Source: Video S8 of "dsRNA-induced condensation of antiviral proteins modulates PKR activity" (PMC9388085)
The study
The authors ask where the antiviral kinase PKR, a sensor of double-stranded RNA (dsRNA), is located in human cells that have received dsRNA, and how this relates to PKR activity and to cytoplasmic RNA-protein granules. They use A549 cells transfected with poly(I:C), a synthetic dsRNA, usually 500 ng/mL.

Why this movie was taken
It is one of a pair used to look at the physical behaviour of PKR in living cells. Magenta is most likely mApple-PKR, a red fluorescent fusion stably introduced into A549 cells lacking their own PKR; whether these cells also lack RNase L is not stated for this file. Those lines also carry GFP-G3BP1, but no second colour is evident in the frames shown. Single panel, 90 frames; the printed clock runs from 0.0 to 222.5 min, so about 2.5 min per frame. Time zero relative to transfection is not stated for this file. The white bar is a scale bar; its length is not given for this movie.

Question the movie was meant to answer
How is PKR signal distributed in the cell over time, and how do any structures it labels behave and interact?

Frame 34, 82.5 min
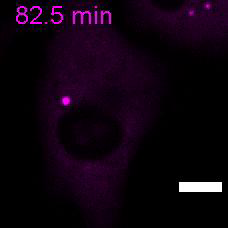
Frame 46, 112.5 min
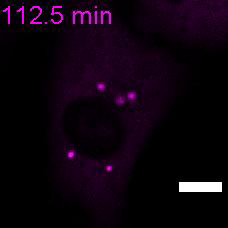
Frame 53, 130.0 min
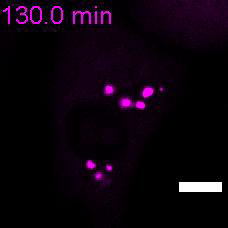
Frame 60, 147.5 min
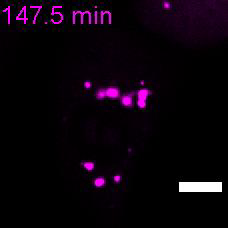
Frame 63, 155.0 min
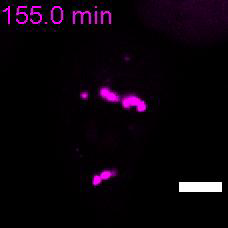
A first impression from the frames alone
A very bright, lumpy PKR assembly appears at the cell margin within one frame and travels inward. This assembly goes from barely detectable at 115 min to intense at 117.5 min. It starts far from the nucleus, is irregular from the start, and then moves inward to join the perinuclear group. The other prominent assemblies were first seen near the nucleus. Near-instant filling of a large, lumpy body suggests PKR coating a pre-existing dsRNA mass, such as a transfection complex just exposed to the cytosol, rather than growth from a small nucleus. If so, the shape and composition of the dsRNA cargo, not PKR phase behaviour, may set the assembly's shape. Arrival from another depth remains possible.

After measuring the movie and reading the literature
Bright PKR clump appears suddenly at cell edge
In one cell a bright clump of the antiviral sensor PKR appears at the cell edge within about 2.5 minutes and moves towards the nucleus; sudden appearance is usual for these clumps, and the likeliest but untested cause is PKR coating transfected double-stranded RNA that has just become reachable.

Untested first: without a dsRNA label, a membrane-damage marker or depth images, this movie cannot show what the assembly contains, why it appeared or how it is moved.

What is seen is one event in one cell. At the flank facing the neighbouring cell a faint spot at 115 min becomes a clipped bright body at 117.5 min, with two thirds of its maximum signal in that frame and the rest over 7.5 min. It moves about 35 pixels inward in 15 min while the cell edge and nucleus hold still, and touches an older focus by 132.5 min. It is not irregular when first bright; lumpiness comes later, in clipped, compressed pixels.

The sudden start is usual. All six well-isolated new foci in this cell, this one included, reach at least half of their early maximum in their first frame, though three of the six start dim. In four other movies, six of six do, one of them with a spot already present a frame earlier, and in a fifth, foci appear from below detection between frames. Four more late foci here start next to other spots and could not be scored. Elongated bodies in the first frame occur in two of five movies, sm03 and sm09; in sm03 the marginal body does not run inward.

PKR rapidly coating dsRNA that has just become accessible fits best, at about 65%. Arrival from another depth and fast growth on a small seed both remain open. I had taken the loss of diffuse PKR as a match in time. The break-point fit is against that: the loss starts at frame 44.5 in the upper cytosol, 46.5 at the flank and 47.5 below the nucleus, while the assembly brightens at 48. The loss is specific to this cell but does not point to this assembly. That cargo sets shape is untested.

The source paper already gives this reading in general form: PKR joins dsRNA foci as poly(I:C) enters, dsRNA is the scaffold, timing depends on release from liposomes, and foci can form at the edge. Figures 1, 2, 4 and 5 were viewed; the supplementary figures were not available. A second group's clusters and lipoplex siRNA release are the nearest outside results. What is left is a measured description of one event, of low interest.

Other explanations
(1) An already-bright body entering the focal plane, about 17%. For: single plane, faint spot in f47, cytosolic fall not locked to f48. Against: equally sudden onset in five other movies, which would all need focal entry. Not excluded without z-stacks. (2) Fast growth or coalescence of PKR-dsRNA below resolution with no pre-formed mass, about 15%. For: compact first frame, growth f48-51. Against: elongated bodies in the first frame of sm03 and sm09. 2.5 min sampling cannot separate it from coating. (3) Cell retraction or drift for the inward path, about 2%: edge and nucleus stay put over f47-53. (4) Display or compression artefact, about 1%: the body is tracked over many frames, though its lumpy outline is affected.

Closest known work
Nearest: PMC9388085 (source, opened): same movie, same reading in general form; what is left is only the measured onset and path of this event. PMC9086502 (Zappa et al., passages opened): mRuby-PKR clusters within about 20 min of poly(I:C), one-minute imaging, merging and segregating, no colocalisation with endosomes or lysosomes, about 5% of PKR in clusters; no marginal one-frame event or inward run in the passages read. PMC9968291 (passages opened): lipoplex siRNA escapes seconds after galectin-9 arrives, disperses in about 20 s and later gathers in foci; same release logic, no PKR. PMC12217163, PMC7156650, PMC4863168, PMC4482072: search openings only.

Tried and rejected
Irregular from the first frame: rejected. Onset unlike other foci: rejected, 6 of 6 isolated foci start suddenly, although 3 of 6 start dim. My earlier reading that the cytosolic loss starts exactly with the assembly: withdrawn after the break-point fit. Cell retraction: rejected. Field-wide bleaching as the whole cause of the cytosolic fall: rejected, neighbour falls about 12% over f47-61. The sm03 fixed-box cytosol measure in a check (flat at 16-19) contradicts the mask in a check (84 to 73); the box was not checked against the cell, so neither is relied on. First automatic tracking missed sm01's early foci; repeated in a check.

